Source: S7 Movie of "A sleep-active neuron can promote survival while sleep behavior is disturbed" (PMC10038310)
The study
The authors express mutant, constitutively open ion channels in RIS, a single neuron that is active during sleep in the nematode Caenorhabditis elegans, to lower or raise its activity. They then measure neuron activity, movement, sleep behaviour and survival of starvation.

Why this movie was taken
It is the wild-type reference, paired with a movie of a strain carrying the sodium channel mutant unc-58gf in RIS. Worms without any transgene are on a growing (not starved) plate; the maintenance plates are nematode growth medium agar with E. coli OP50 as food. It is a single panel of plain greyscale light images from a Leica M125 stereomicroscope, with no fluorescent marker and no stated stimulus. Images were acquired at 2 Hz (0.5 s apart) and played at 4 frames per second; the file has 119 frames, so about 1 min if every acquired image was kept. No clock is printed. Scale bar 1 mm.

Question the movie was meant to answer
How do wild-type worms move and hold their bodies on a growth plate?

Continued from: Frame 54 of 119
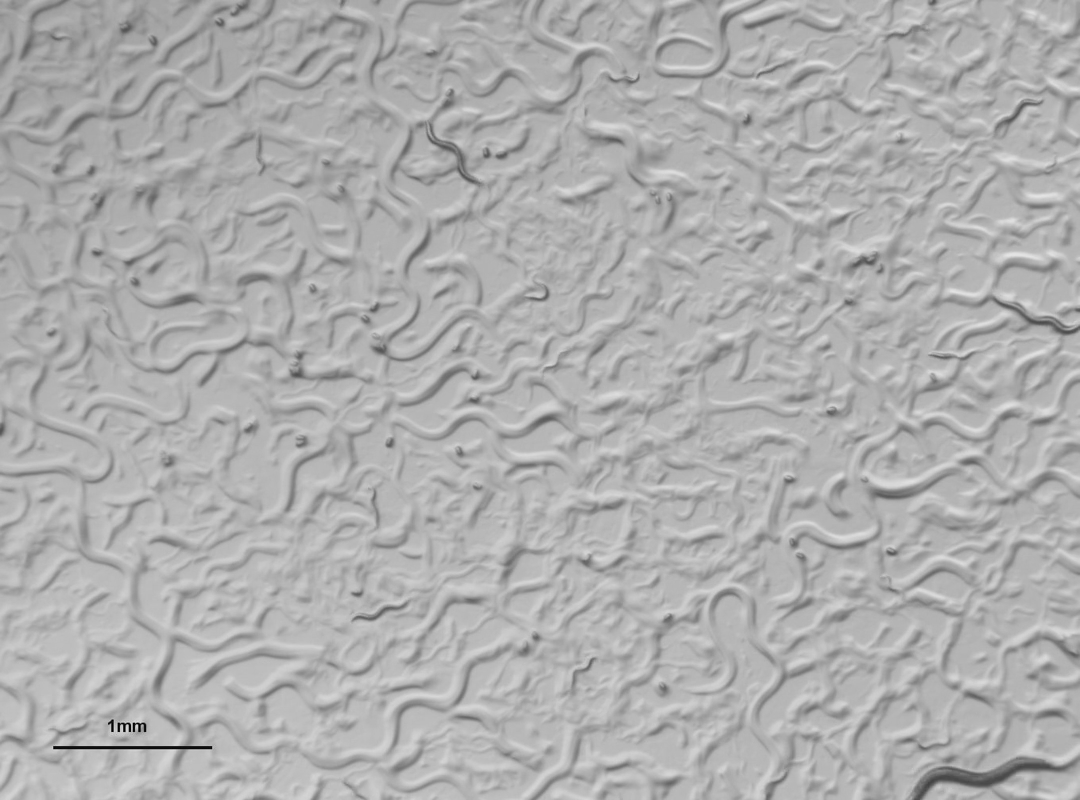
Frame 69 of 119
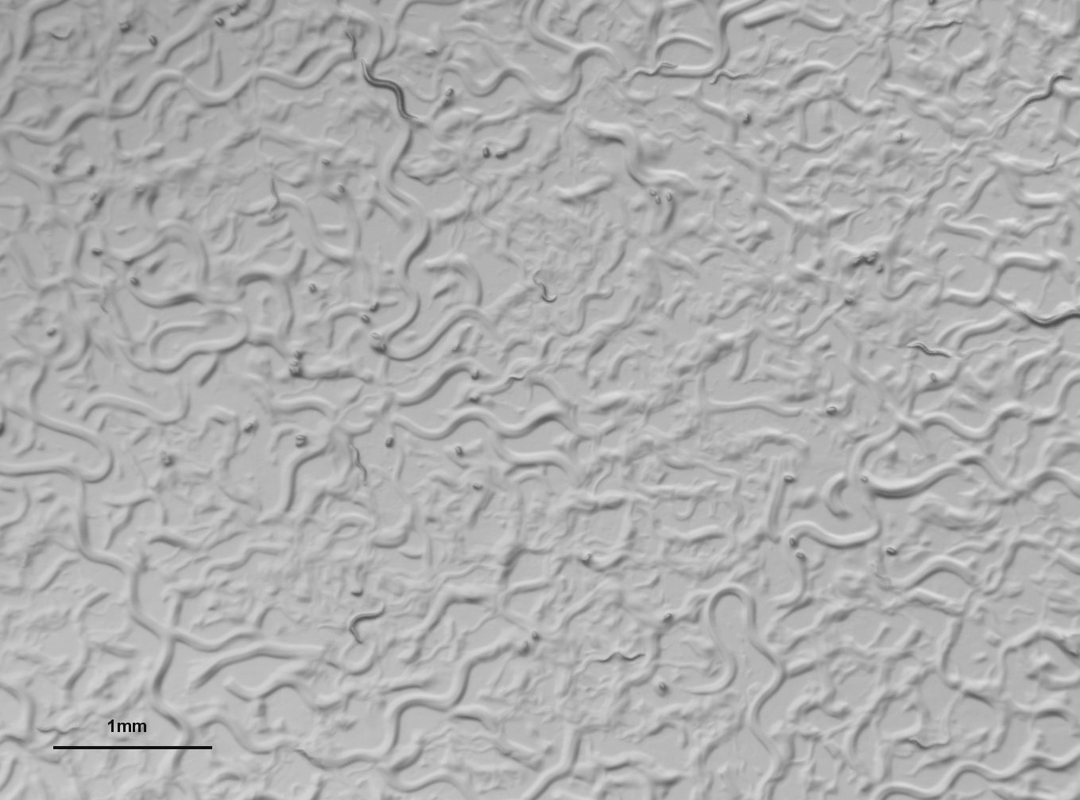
The wild-type larvae alternate between brief holds, reorientation and forward crawling, the pattern expected of awake animals dwelling on food. The small U-shaped larva keeps its bend for about another second, then opens into an S within 2–3 s, supporting dwelling rather than sleep; afterward it moves little. The right-hand larva also ends its hold, sliding about 0.15 mm farther out of the field before nearly stopping again.

The central larva speeds up slightly, to about 0.08 mm/s. Its front bends to one side, then back to the other as it enters a wide groove left by the central adult, and the tail follows; a tiny larva lies just ahead of it. The larva in the lower part of the field advances about 0.2 mm, backs up by nearly as much within about a second, then curls its leading end into a deep hook. This looks like a short reversal and turn, probably a switch from forward to backward drive followed by one-sided muscle contraction.

Meanwhile the large worm at the lower corner crawls out at roughly 0.25 mm/s, and other larvae advance 0.1–0.3 mm.

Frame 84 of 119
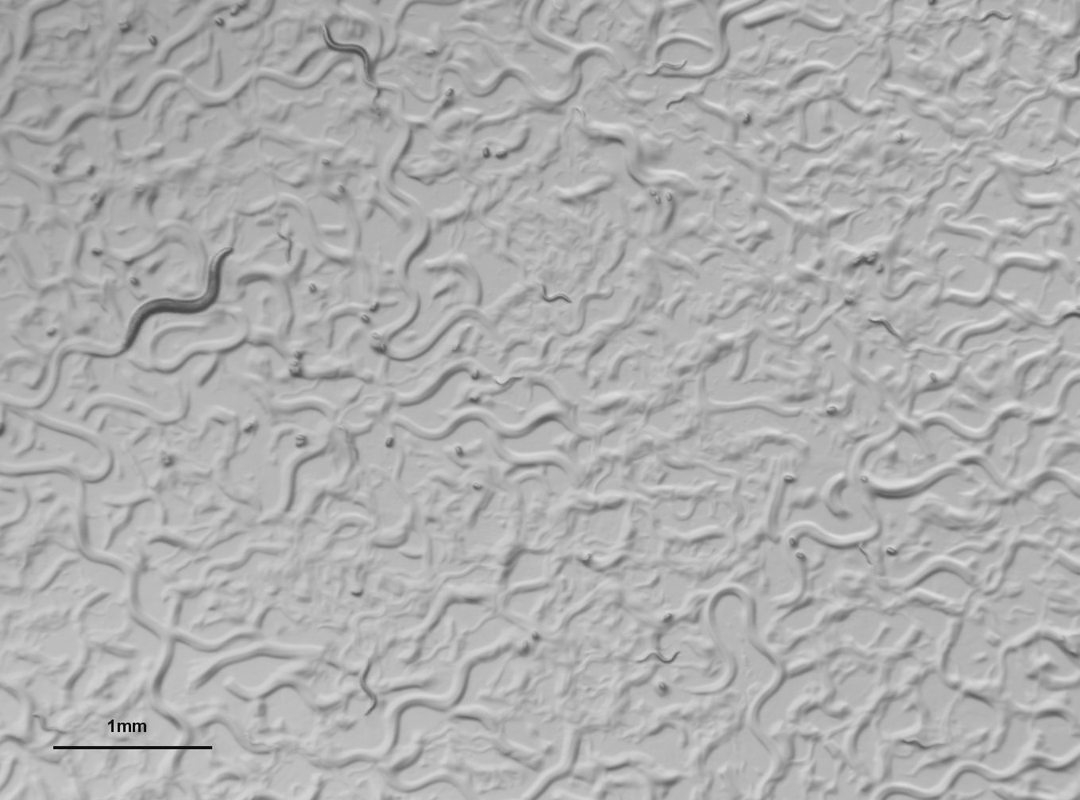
The wild-type motor circuit sustains a clean, rhythmic forward run in a worm about 1.0 mm long that enters from the left edge. It is slimmer than the adults seen at the start, so it is probably a young adult or late larva, not one of them. Its leading end swings to one side, then the other, about once every 2.5 s (0.4 Hz), and travels roughly 1.6 mm in 6.5 s, about 0.25 mm/s. The rear follows each bend and leaves a fresh groove, so the wave passes along the body without faltering.

The larva in the lower part of the field opens its deep hook within about 2.5 s, then crawls roughly 0.4 mm on a new heading, supporting the reversal-and-turn reading: forward drive has resumed. The small S-shaped larva also leaves its hold, straightening and advancing slightly, so its stillness was a pause.

The former central larva, now near the upper edge, keeps its head leading outward. It slides past the tiny larva in its way, which comes out beside its tail and crawls off, then bends out of the wide groove. It gains about 0.4 mm at roughly 0.05 mm/s without reversing.

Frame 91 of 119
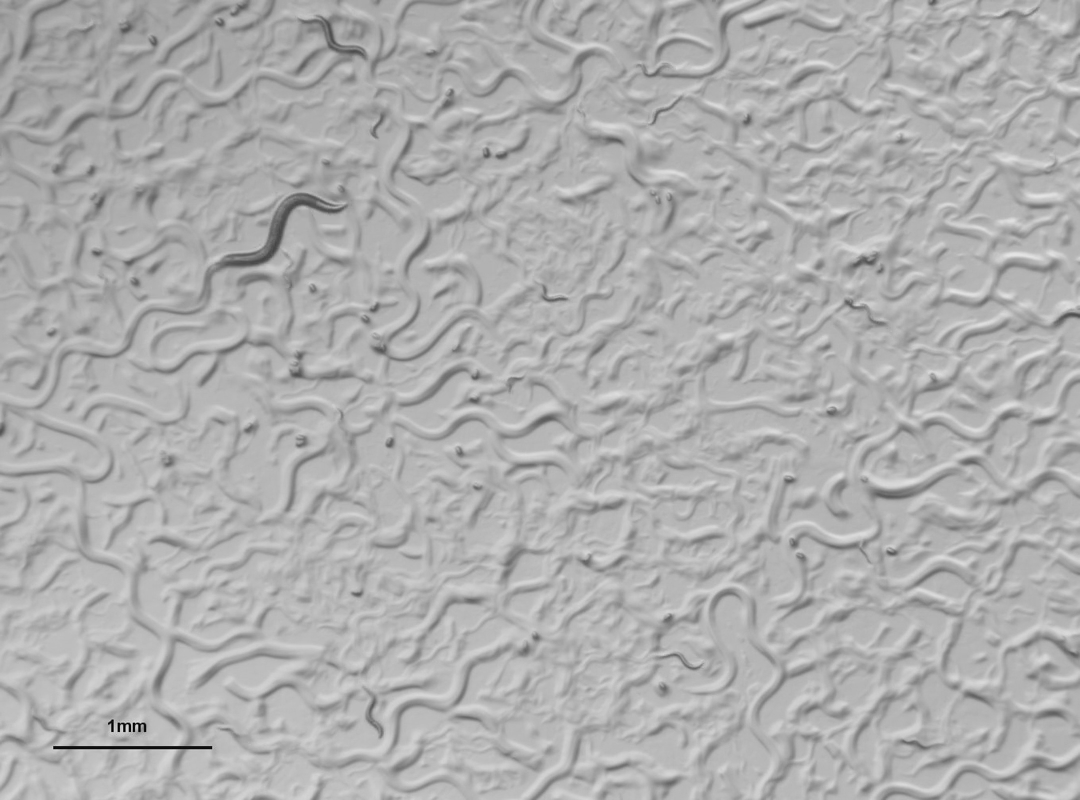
The slim adult-sized worm's motor circuit keeps a steady forward rhythm. Its head bends to one side, extends, swings sharply to the other side, and returns to its starting phase after about 2.5 s, repeating the 0.4 Hz cycle seen before. Each cycle carries the worm about 0.5 mm, so it holds 0.2–0.25 mm/s, and its tail leaves the older bends as a fresh groove. This repeatability fits bends started at the head and relayed backward, with no visible pause.

The worm's nose reaches one end of a small crawling larva just before its sharp swing, and its body passes over the spot while the larva slips out on the far side. Nose touch can trigger withdrawal in other work, but this worm does not reverse, and the swing falls on its normal rhythm, so contact need not explain it.

The larvae remain awake. The larger one near the upper edge continues outward at about 0.05 mm/s, the lower one keeps its new heading, and several smaller ones advance 0.1–0.2 mm. A tiny larva at centre barely shifts while holding its bend, probably a pause.

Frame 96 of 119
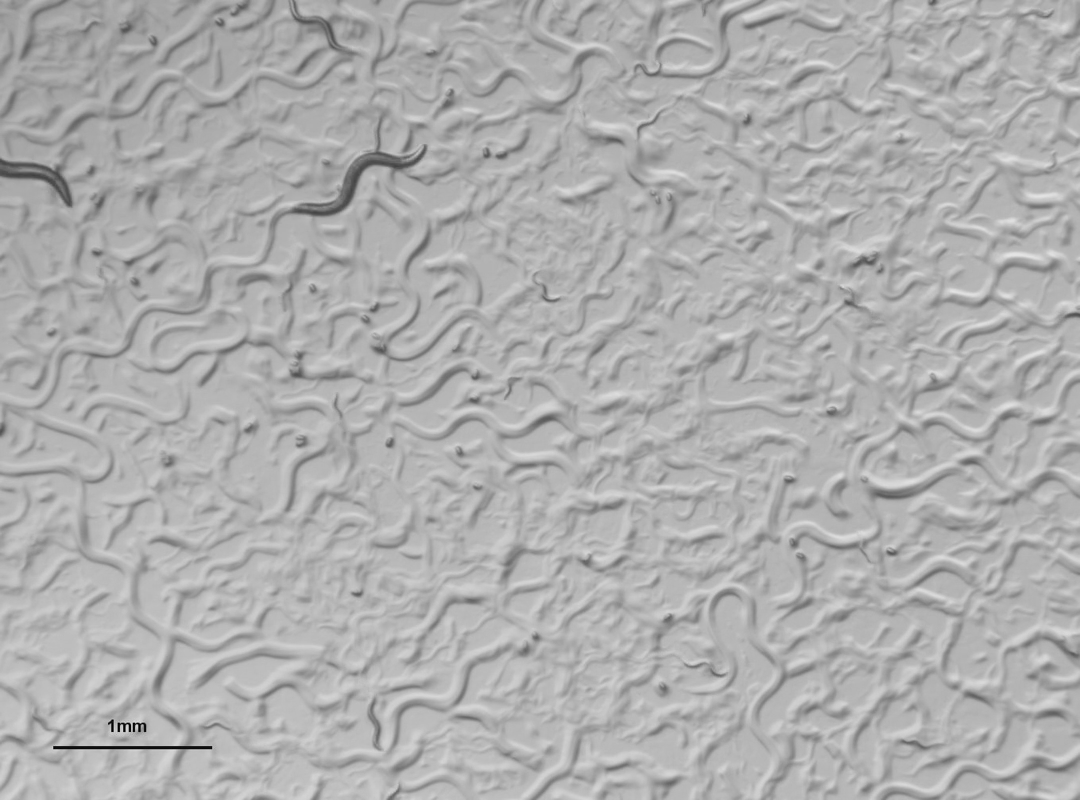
The adult keeps its forward rhythm even when it meets another animal. Its head swings to one side, crosses over and begins the next swing within about 2–2.5 s, carrying it roughly 0.6 mm (0.25 mm/s) as its tail follows through the older bends. About midway, its head region meets the end of a small larva that has been extending toward it. The adult continues without stopping or reversing, and the larva ends up stretched out beside its body. In other work, nose touch can activate sensory neurons such as ASH and trigger withdrawal; here the contact was probably too light or glancing, if sensed at all.

A second adult enters from the left edge at about 0.3 mm/s, its leading tip bending one way and then the other. The upper larva slides partly out of the field at about 0.05 mm/s. The tiny central larva swings one end into a hook, supporting a pause rather than sleep.

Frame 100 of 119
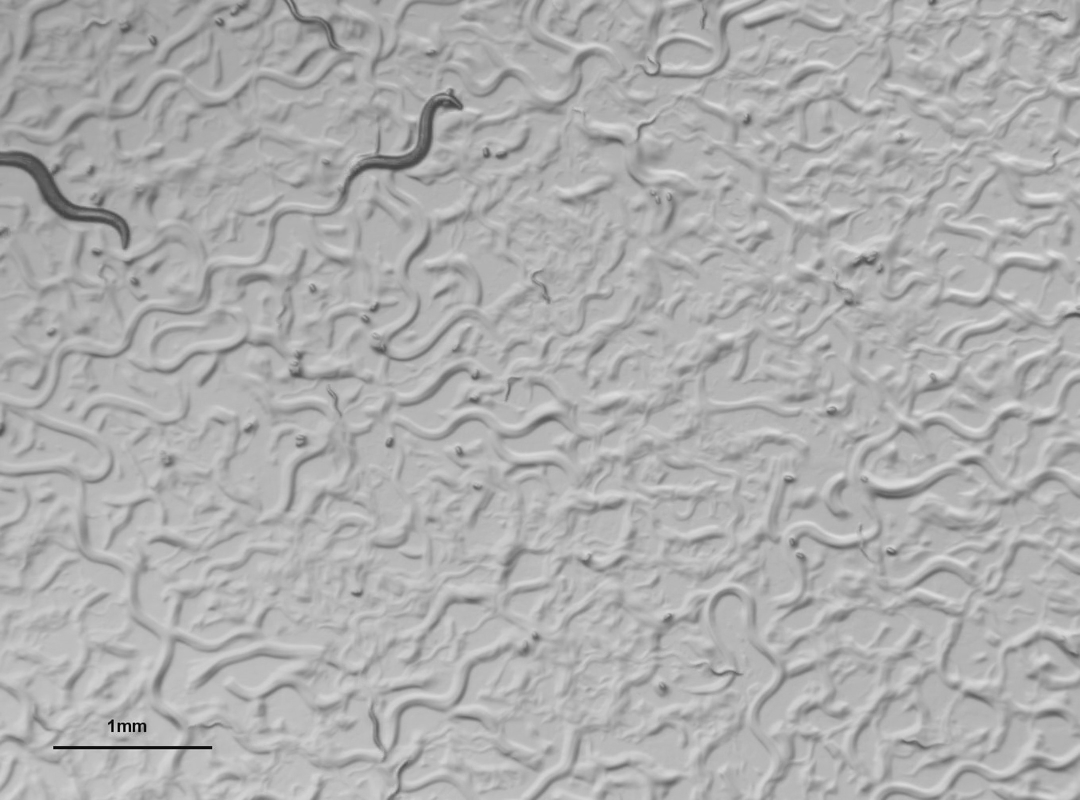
Both adult-sized worms hold forward drive while their heads swing. The second adult's head swings outward, crosses over, extends and hooks back within about 2 s (near 0.5 Hz). It covers roughly 0.5–0.6 mm along its path, or 0.25–0.3 mm/s, with the body following each bend, so the head-to-tail wave seen in the first worm is not peculiar to one animal.

The first worm's head bends up and curls sharply over a small oval, probably an egg, nudging dark material beside it against its own flank. Its body keeps sliding at about 0.2 mm/s through the curl, close to its earlier pace, so neither the bend nor the touch makes it stop or reverse.

The larva it met also keeps moving: its leading end turns and creeps along the worm's flank toward the tail, while its rear still lies in the straight track it arrived by. This is probably a passive deflection by the larger body.

Most other larvae remain awake. One enters farther at the lower edge, several advance about 0.1 mm, and the tiny central one flicks its lower end to a new side.

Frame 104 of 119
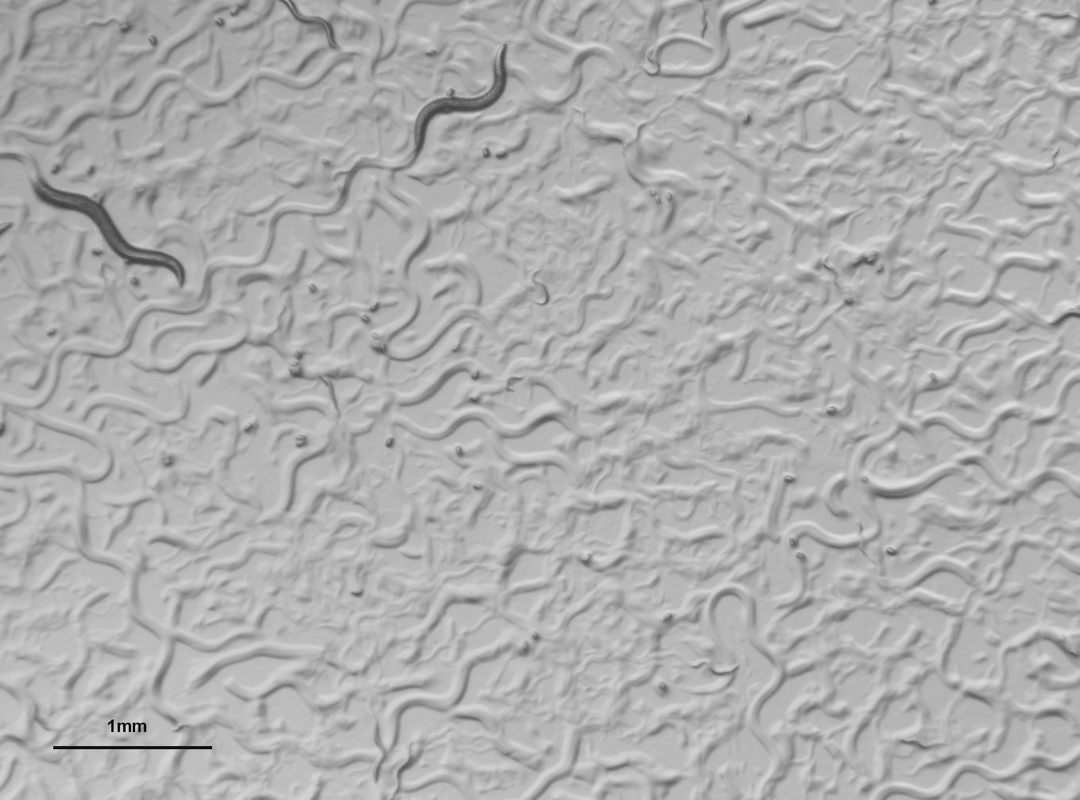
The first worm goes on with its forward run at an unchanged pace. Its head uncurls, extends past the small oval and then bends to the opposite side, while its tail slides about 0.5 mm along the groove in 2 s (about 0.25 mm/s). The oval stays in place, as expected of an egg, and the worm neither reverses nor lingers there.

The second adult completes another head cycle: its head leaves one hook, swings outward, extends and hooks back within 2 s (about 0.5 Hz). Its head advances about 0.4 mm in a straight line, much as before, and its tail clears the field edge inside its own groove. Both worms therefore keep renewing bends at the head and passing them tailward.

The larva that met the first worm draws the last of its body out of its straight track, leaving only a faint groove, and its leading end emerges behind the worm's tail. From there it heads off on its own course, so the encounter changed its direction without halting it.

Another worm's tip appears at the left edge. The upper larva shifts barely 0.05 mm, whereas the tiny central one curls again and another straightens while advancing about 0.15 mm, so larvae still mix dwelling with small movements.

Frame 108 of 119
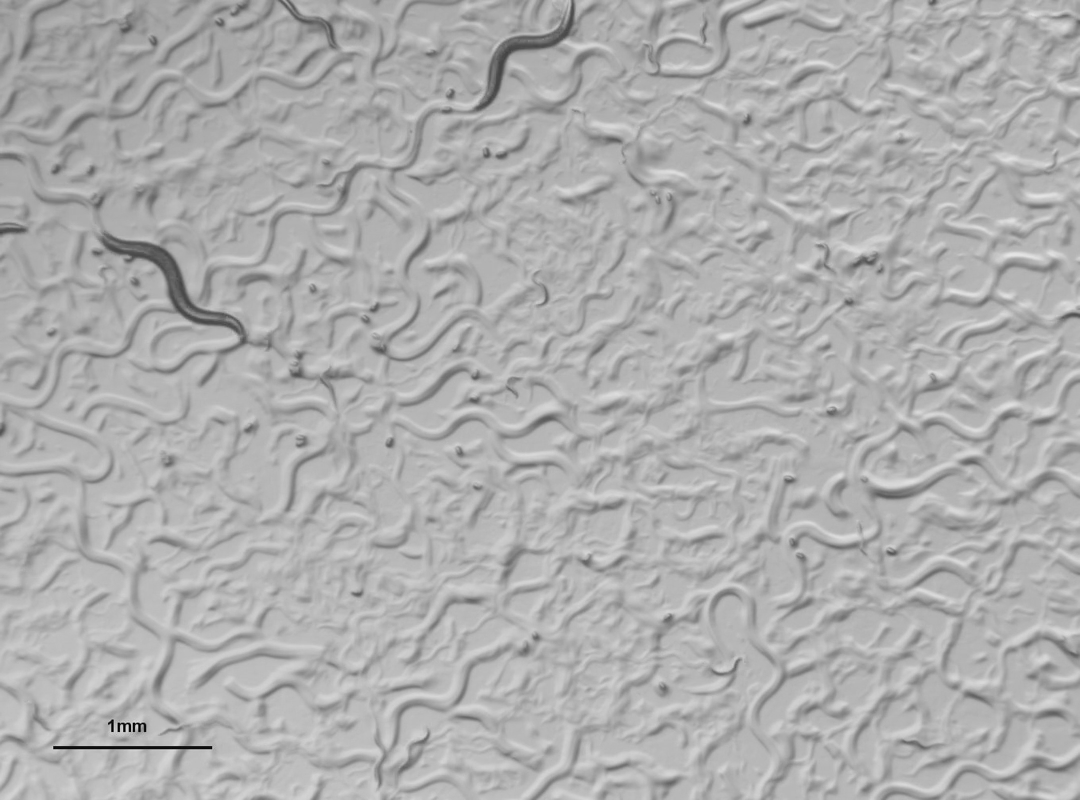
Both worms hold forward drive. The first slides about 0.5 mm along its path in 2 s (0.25 mm/s), and its head swings aside and back before leaving the upper edge. The second adult's head starts bent, extends toward the opposite side, then hooks again within about 2 s. Its body moves about 0.5 mm, while its tail leaves the older bends as a groove. The 0.5 Hz rhythm therefore persists, as expected if bends begin at the head and are relayed tailward.

A second small dark spot, probably an egg, lies in the groove the first worm has left. It was already pressed against the flank when only the head had reached that place, before the mid-body vulva could have passed, so it was probably an older egg that was nudged and then uncovered, not one laid here.

The larva deflected by the first worm crawls on by about 0.1 mm. A third worm's tip extends slightly farther in from the left edge. The lower-edge larva advances about 0.15 mm in an S-shape and the tiny central larva keeps a shallow hook, but the upper larva barely shifts, so pausing remains individual.

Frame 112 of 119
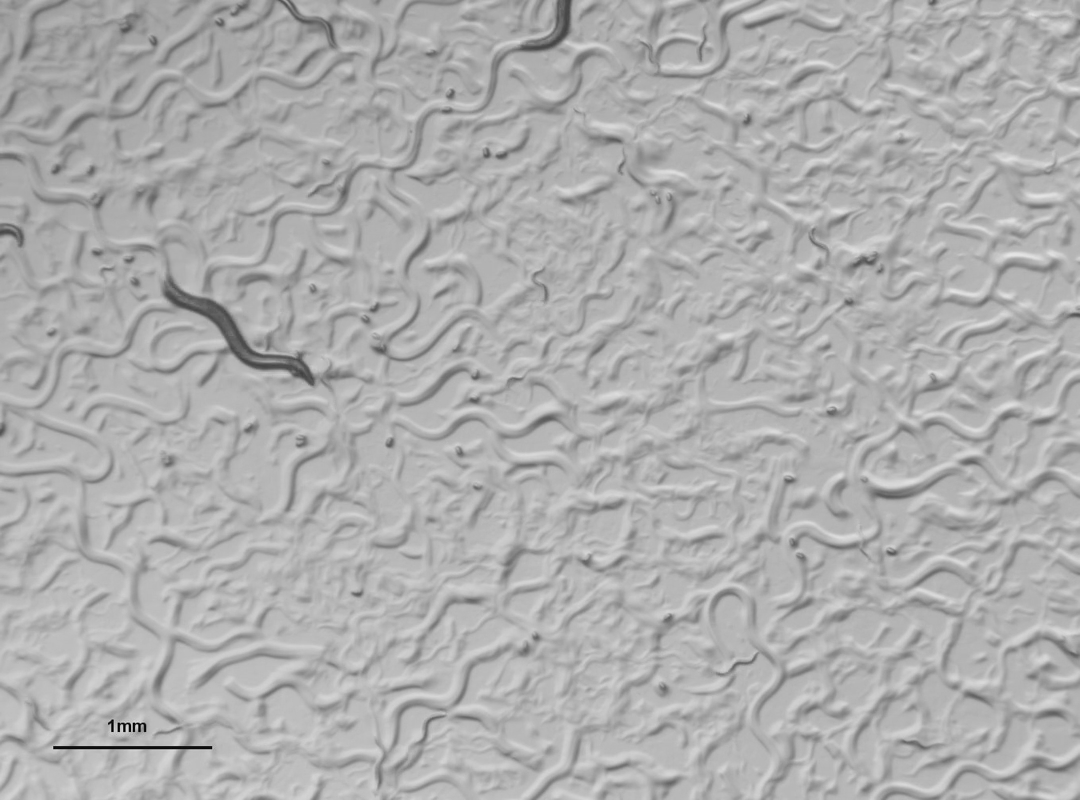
The second adult sustains forward drive through another full head cycle, and ovals in its path, probably eggs, do not break the rhythm. Its head leaves one bend, swings to the opposite side, reaches the ovals after about 1.5 s, then bends back as it passes over them, so it returns to its starting phase in 2 s (about 0.5 Hz). The tail slides roughly 0.5 mm along the same path at a steady 0.25 mm/s. Touch alone is therefore not enough here to trigger a reversal, perhaps because the contact is light or the objects are odourless and inert.

The first adult keeps a similar pace while leaving the field. The spot it uncovered stays in the groove, as an egg would.

The third worm's visible tip curls while gaining only about 0.1 mm, so it probes more than it travels. The lower-edge larva extends about 0.2 mm and the lower right larva opens its U-bend, whereas the upper larva barely shifts: pausing still differs between individuals.

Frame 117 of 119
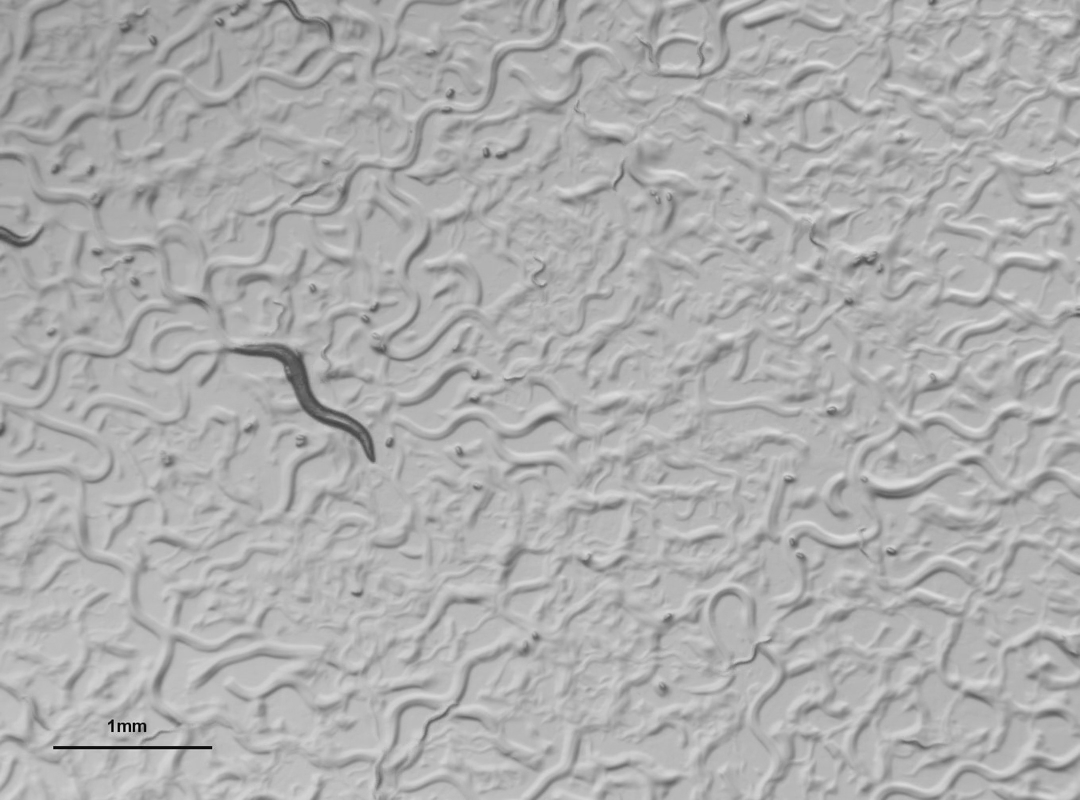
The second adult's motor circuit completes one more cycle without a pause. Its head bends to one side, extends, hooks to the other side and bends back within about 2 s (still about 0.5 Hz), while head and tail both travel about 0.6 mm in 2.5 s, again near 0.25 mm/s. The probable eggs stay fixed on the agar while its body slides past, so the worm neither drags them nor withdraws from them.

The third worm now begins to come in: its tip uncurls, swings to the opposite side and gains about 0.15 mm. That could start a forward run, although which end leads is uncertain. The first adult finishes leaving, its groove empty.

The lower-edge larva moves about 0.2 mm and the lower right one about 0.1 mm; the tiny central larva curls again, while the upper larva barely shifts. In this minute, wild-type adults mostly crawl in regular, actively held waves, with brief individual pauses and turns, while larvae dwell more. That is the reference for the RIS unc-58gf strain, though RIS activity itself is not visible.

